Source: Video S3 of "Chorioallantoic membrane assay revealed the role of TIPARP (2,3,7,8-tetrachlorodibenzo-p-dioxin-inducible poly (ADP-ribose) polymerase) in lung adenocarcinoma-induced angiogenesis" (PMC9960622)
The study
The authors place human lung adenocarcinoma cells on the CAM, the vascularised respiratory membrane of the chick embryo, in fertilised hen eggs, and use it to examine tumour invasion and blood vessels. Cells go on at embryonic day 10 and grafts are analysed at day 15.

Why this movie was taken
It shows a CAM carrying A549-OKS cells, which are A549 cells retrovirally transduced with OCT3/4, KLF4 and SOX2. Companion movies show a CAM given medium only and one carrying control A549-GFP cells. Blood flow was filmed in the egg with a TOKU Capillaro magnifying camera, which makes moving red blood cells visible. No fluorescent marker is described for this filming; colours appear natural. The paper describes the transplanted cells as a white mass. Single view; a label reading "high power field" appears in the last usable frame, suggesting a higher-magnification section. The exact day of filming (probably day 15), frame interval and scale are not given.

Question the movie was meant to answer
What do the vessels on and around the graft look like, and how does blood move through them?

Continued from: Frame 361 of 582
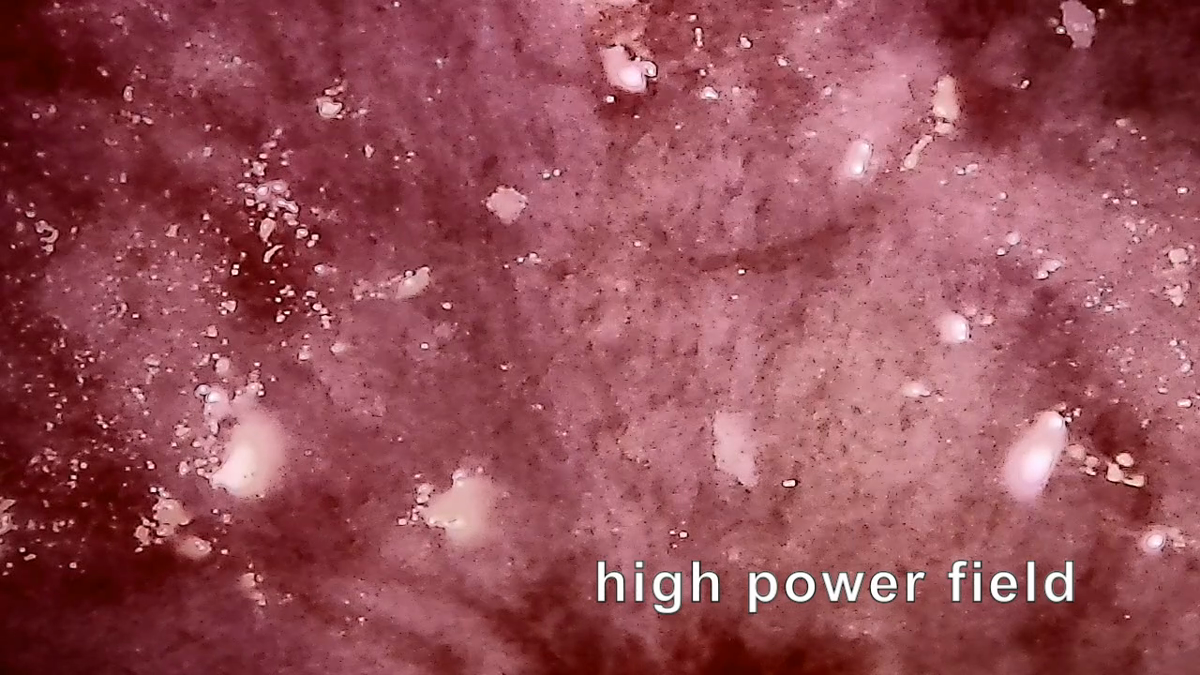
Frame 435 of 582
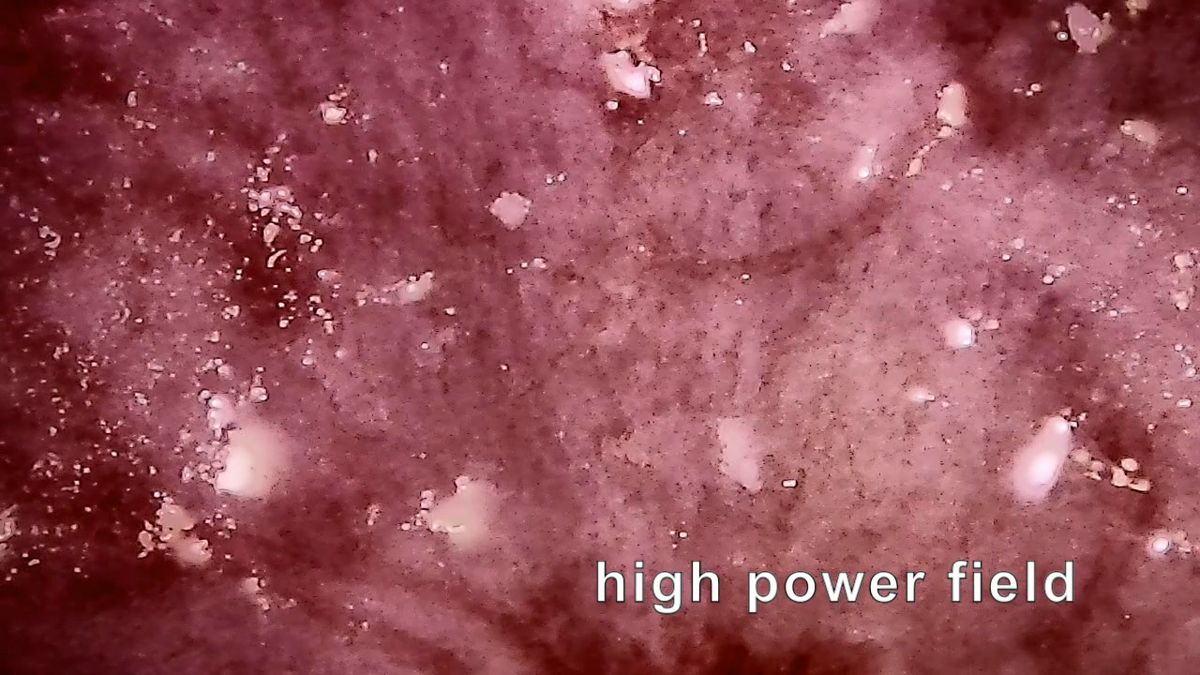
Blood keeps collecting into the graft's curved vessel from the hairpin loop and from the vessel rising out of the palest tissue, in unchanged directions. The curve seems to lengthen as its outer arm becomes easier to see, but this is not a vessel filling: its middle part keeps the same darkness, the outer arm darkens only slightly, and the flow within it is already established. The wet-surface glare beside that arm recedes while new glare appears further out, so a slight tilt of the settling membrane probably unveils a vessel that was already carrying blood. A shallow furrow at a nodule's edge would not carry this directed stream.

Fine vessels in the palest tissue still carry red cells slowly inward, so tumour cells there have flowing blood close by. The speed along the curve rises and falls slightly, but the drift of the whole field varies in the same rhythm, so uneven frame capture is more likely than the heartbeat. The near-parallel streaks and blood-dark areas keep their arrangement, with no sign of active bleeding.

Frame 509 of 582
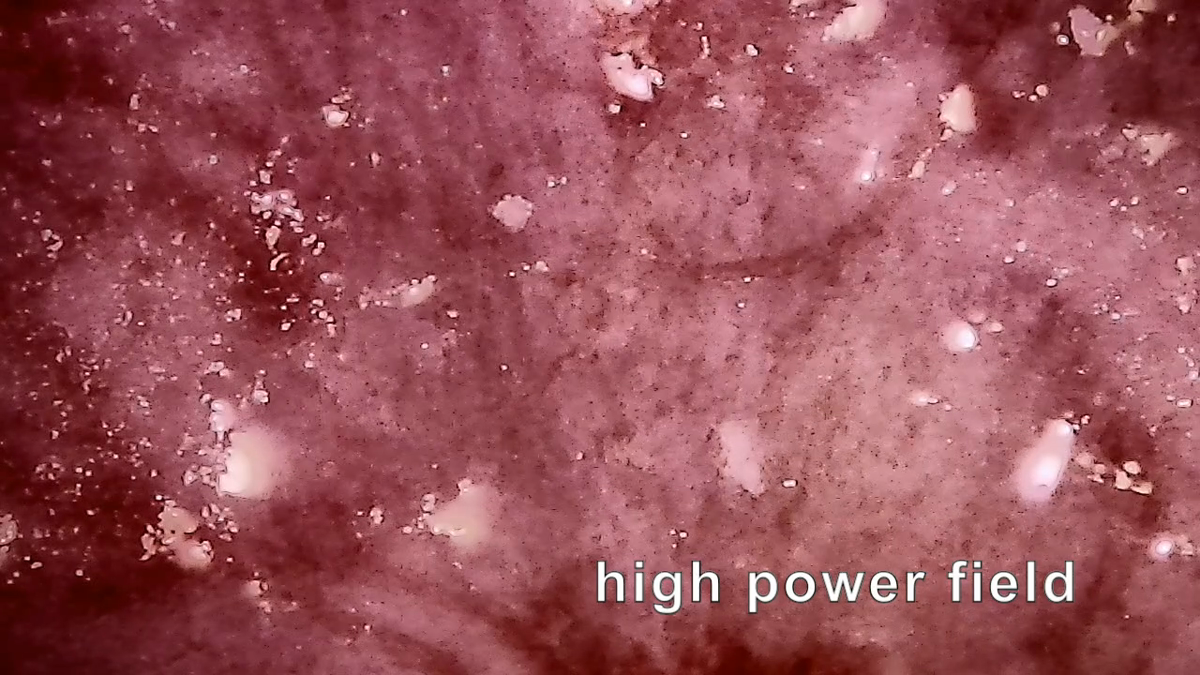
The graft's small vessels remain perfused in the same pattern. Red cells run along the curved vessel at much the same speed as before, and the hairpin loop and the vessel from the palest tissue keep delivering blood into it. The curve's contrast wavers from moment to moment as uneven clusters of red cells pass along it, while its path stays the same. A vessel already full and flowing explains this better than progressive filling or a furrow.

Fine vessels in the palest tissue still carry slower streams, and a stream running the opposite way to the curve enters the graft beside the curve's outer arm, so supply and drainage lie close together here. The near-parallel streaks keep their arrangement, and the flanking blood-dark areas neither move nor spread, so there is no sign of haemorrhage spreading or of vessels emptying. The tissue moves together by a very small amount, while the wet-surface glare changes only locally, consistent with continued slight settling.

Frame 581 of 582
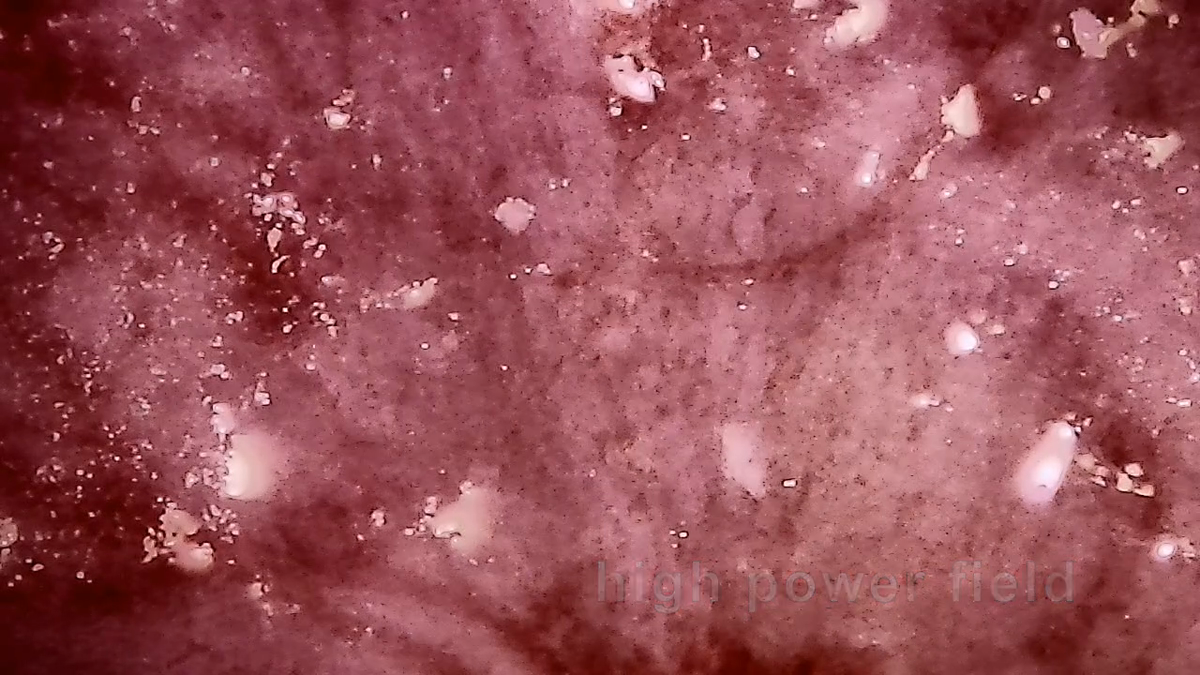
The graft's circulation ends this section as it began, perfused and unremodelled. Blood still enters through the hairpin loop and fine vessels, and still leaves the palest tissue through the rising vessel and the dark curve, whose course does not change. The blood-dark patch bordering the pale tissue shows no directed movement, in contrast to the vessels around it, which favours leaked, clotted or stagnant blood there.

The movie therefore answers both parts of the question, at least in pattern. Distinct vessels converge on the graft, mostly from one side, and some carry blood in while others carry it out. Few vessels look sharply bounded across the palest tissue, yet moving red cells reveal a winding network of small ones within it, so its cells need not depend on the margin alone. Whether blood passes from feeding to draining vessels directly or through capillaries hidden by the tissue remains open. Whether OCT3/4, KLF4 and SOX2 shaped this pattern cannot be judged from this graft alone.

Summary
The chick heart pumps blood through the chorioallantoic membrane. Arteries bring oxygen-poor blood in, the capillary plexus takes up oxygen, and veins carry the blood back. The A549-OKS graft, probably the pale tissue, draws on this host circulation and is perfused. In the low-power section (frames 1–285), blood-filled vessels converge on the pale tissue mainly from one side, and red cells stream inward along some and outward along others. The vessels keep their courses and widths throughout. The dark blood patch neither spreads nor clears and has no stream within it, so active bleeding is unlikely.

From frame 286 the movie shows the tissue about three times larger. Here a dark curve is a vessel carrying red cells toward the side of the converging vessels. A winding hairpin loop and a vessel rising from the palest tissue feed it, while finer vessels carry blood more slowly into that tissue. The curve's apparent lengthening toward frame 435 is mostly receding surface glare, not filling.

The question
The movie answers this largely. The vessels form a lopsided fan of many narrow, partly curved branches, with a winding network inside the pale tissue that is easier to detect from moving red cells than from its outlines. Blood moves through it continuously and in constant directions in both sections: feeding and draining vessels are interleaved, and blood runs about two to three times faster in the narrow tributaries than in the wide collecting curve.

Absolute speed stays unknown because scale and frame interval are not given. A pulse cannot be judged: the speed along the curve varies rhythmically, but the drift of the whole field does too, which points to uneven frame capture. In the nodule-skirting curve, the broad lighter band and the ragged border band no stream can be followed, which does not prove stasis.

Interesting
First, blood entering through the hairpin loop appears to continue into the collecting curve along one unbroken path. The authors' caption to a companion movie says arterial and venous vessels are connected here, and this path would fit such a link, but I cannot prove that the loop is arterial or that no capillaries intervene. In the normal membrane, direct arteriovenous connections would bypass the capillaries and reduce gas exchange (PMC6303259). Fluorescent dextran followed from artery to vein, with arterial and venous marker staining, would test it.

Second, the fan of many fine, winding vessels contrasts with the wide vessels and simple branches of the medium-only membrane and the fewer, wider, straighter vessels around the A549-GFP graft in the companion movies, and resembles the fan around the A549-TIPARP graft. Vessels also converge on the A549-GFP graft, so convergence itself is not special to these cells. With one movie each, an effect of OCT3/4, KLF4 and SOX2 is suggested rather than shown; blind counts of vessel tortuosity over many eggs would settle it.

Third, the blood patch and a smaller dark spot lack directed movement. They could be old leakage from fragile vessels, grafting injury, or stagnant pools. I favour blood outside vessels for the larger patch, because it is still while neighbouring vessels flow. Injected dextran with endothelial staining of sections would test this.

